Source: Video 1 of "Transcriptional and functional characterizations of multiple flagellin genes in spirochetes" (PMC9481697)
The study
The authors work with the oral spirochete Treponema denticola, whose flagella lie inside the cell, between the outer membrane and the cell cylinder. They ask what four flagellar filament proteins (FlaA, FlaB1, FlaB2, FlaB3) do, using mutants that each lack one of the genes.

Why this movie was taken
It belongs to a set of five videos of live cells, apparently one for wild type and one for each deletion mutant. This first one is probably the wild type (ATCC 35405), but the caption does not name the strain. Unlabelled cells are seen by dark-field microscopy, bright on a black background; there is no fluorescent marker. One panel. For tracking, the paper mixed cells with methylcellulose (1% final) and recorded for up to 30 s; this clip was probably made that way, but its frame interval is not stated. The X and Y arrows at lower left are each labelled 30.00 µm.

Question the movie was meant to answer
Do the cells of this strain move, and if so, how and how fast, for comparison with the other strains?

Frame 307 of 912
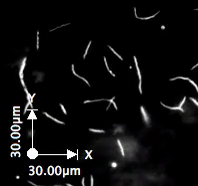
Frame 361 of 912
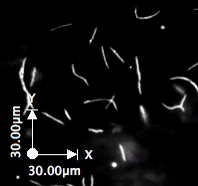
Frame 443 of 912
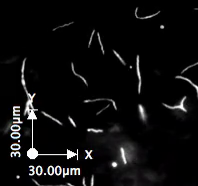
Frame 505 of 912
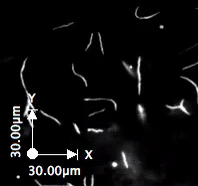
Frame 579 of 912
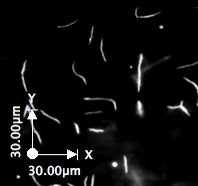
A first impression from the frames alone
A cell enters a zigzag state, holds it for hundreds of frames without travel, then straightens quickly. Seen: the nearly straight cell becomes wavy around 307-339, stays zigzag to about 573, and is straight by 599, with no visible collision and little net movement. The exit takes about 25 frames after roughly 230 frames in the bent form. Established: in the spirochete model, motors at both ends turning in the same sense flex the cell without thrust. Inference: a long-lived flex state with abrupt exit. It gains no useful run after straightening, so the motors may have stopped rather than regained coordination. Rolling of a fixed bend is less natural for such a lasting shape but is not excluded.

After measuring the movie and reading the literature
One spirochete snaps bent, freezes, then snaps straight
One nearly parked oral spirochete bent in two quick steps, held a zigzag shape almost motionless for about 200 video frames, and then became straight within eight frames, for a reason the movie cannot show.

One cell carries this finding. By a common rule, it alone among 44 long tracks in five movies goes from straight to a still, bent shape for at least 150 frames and back: 1 of 14 in this movie, 0 of 30 in the other four. These numbers cannot show a strain difference. The cause was not testable: no motors, flagella or 3D shape are visible, and there is no motor-deficient control.

Treponema denticola is moved and shaped by two bundles of flagella under its outer membrane, one from each end. This short, nearly parked cell is almost straight until frame 311. A bend then forms in its middle and right part, most of it within four frames. About 60 frames later the left end hooks and brightens while the first bend keeps its size. The zigzag holds for about 200 frames with 0.03 pixel scatter and no passing wave. At 577-585 it straightens, in at most eight frames rather than 25, and no run follows. A video refresh at 501 leaves the shape unchanged, so stale compressed data do not explain it.

The interpretation is only partly supported. A long-lived bent state without travel and with an abrupt exit is seen. Active twisting by motors turning in the same sense is weakened because the shape stays still; stopped or stalled motors remain inference. I also tested whether the ends switch separately. The second step is mainly at the left end, but both ends shift a little at every step, and the exit is close to uniform shrinkage of one profile. The profiles before and after the second step correlate at 0.92-0.94, and their mismatch is only about twice the slow drift. A bent rigid cell rolling in steps is therefore weakened, not excluded. Sticking and release is also open: another cell lay about 5 µm away at exit, without visible contact. Brightness changes are mixed.

Holding a bend is not special: 4 tracks in Videos 3 and 4 do so. Repeated bending is also seen in Video 5.

The paper plots speeds and swim rings, in Figure 4 and supplementary Figure S5, and static shapes in Figure 8, where a wild-type cell has a hooked end and wavy parts. It does not describe this event. The nearest opened paper is a review of spirochete motility (PMC7225975), in which Leptospira ends change shape and swimming pauses; Borrelia has a known flex mode. What is left as new is the timing of one episode in T. denticola. Fast 3D imaging of many cells, with motor-deficient and chemotaxis mutants, would decide between a motor pause, a snag and a roll.

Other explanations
Adhesion and release, about 25%: an end sticks to glass or polymer, then lets go. For: parked cell, left spot grows in place and goes in one sampled step, another cell about 5 µm away at exit. Against: no contact seen; the first bend is in the mid/right part. Not excluded.
Rigid bent shape rolling in steps, about 20% (raised): For: profiles before and after step 2 correlate at 0.92-0.94, and the exit is nearly proportional collapse; the near-straight end state is what an edge-on planar bend gives. Against: the extra left-end change at step 2 with constant mid bend, and the leftover above drift. Weakened, not excluded.
Particle joining and leaving the left end, about 10%: none seen arriving or leaving, but one could come from another focal plane. Does not explain step 1.
Active flexing with both motors turning the same way, about 10%: expects a changing shape; dwell scatter is 0.03 px, though fast small wobble could be hidden.
Dead or passive cell, about 10%: plateaus and steps are unlike diffusion, but viability was not tested.
Codec artefact, under 5%: shape survives the refresh at 501.

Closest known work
Nearest: PMC7225975 (opened; review). Leptospira ends switch between spiral and hook; symmetric forms pause swimming although the cell keeps rotating. Same: shape change linked to no net travel. Differs: genus; here the shape looks static and no run follows. It also gives the two-motor same-sense model and cites T. denticola shape depending on flagella (Ruby 1997, not opened). Left as new: only the timing of one T. denticola episode (two-step entry, about 200 frames held, exit in at most 8 frames).
PMC10703414 (opened): Borrelia run, flex, reverse. Same: non-travelling bent mode. Differs: genus; no dwell times in passages read.
PMC10691653 (opened): spirochete hook cross-links and motility; no shape switching in passages read.
PMC12070737 (opened): T. denticola AtcS motility; no flex record in passages read.
Searches found no timed bending in T. denticola; older closed papers may hold it.

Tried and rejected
Step search in all movies finds 579 and 373, but most other hits are moving or crossing cells and keyframes. First tracker did not list the target, so its null is not used. Second tracker: target 14.7 sd at 579 and 11.0 sd at 313, static bent run 234 frames, but it misses the step at 373 (its rms hardly changes), 3 of 12 comparison series failed, and other-movie cells reach 9.4-9.9 sd, so abruptness alone is not unusual. It was replaced by the census in a check. The straight-line rms jumps at 730-800 in a check were dropped; probably the neighbour entering the box. Withdrawn from the first version: that the two ends are shown to switch separately, and that brightness supports out-of-plane bending throughout. Stale codec data and a splice rejected.

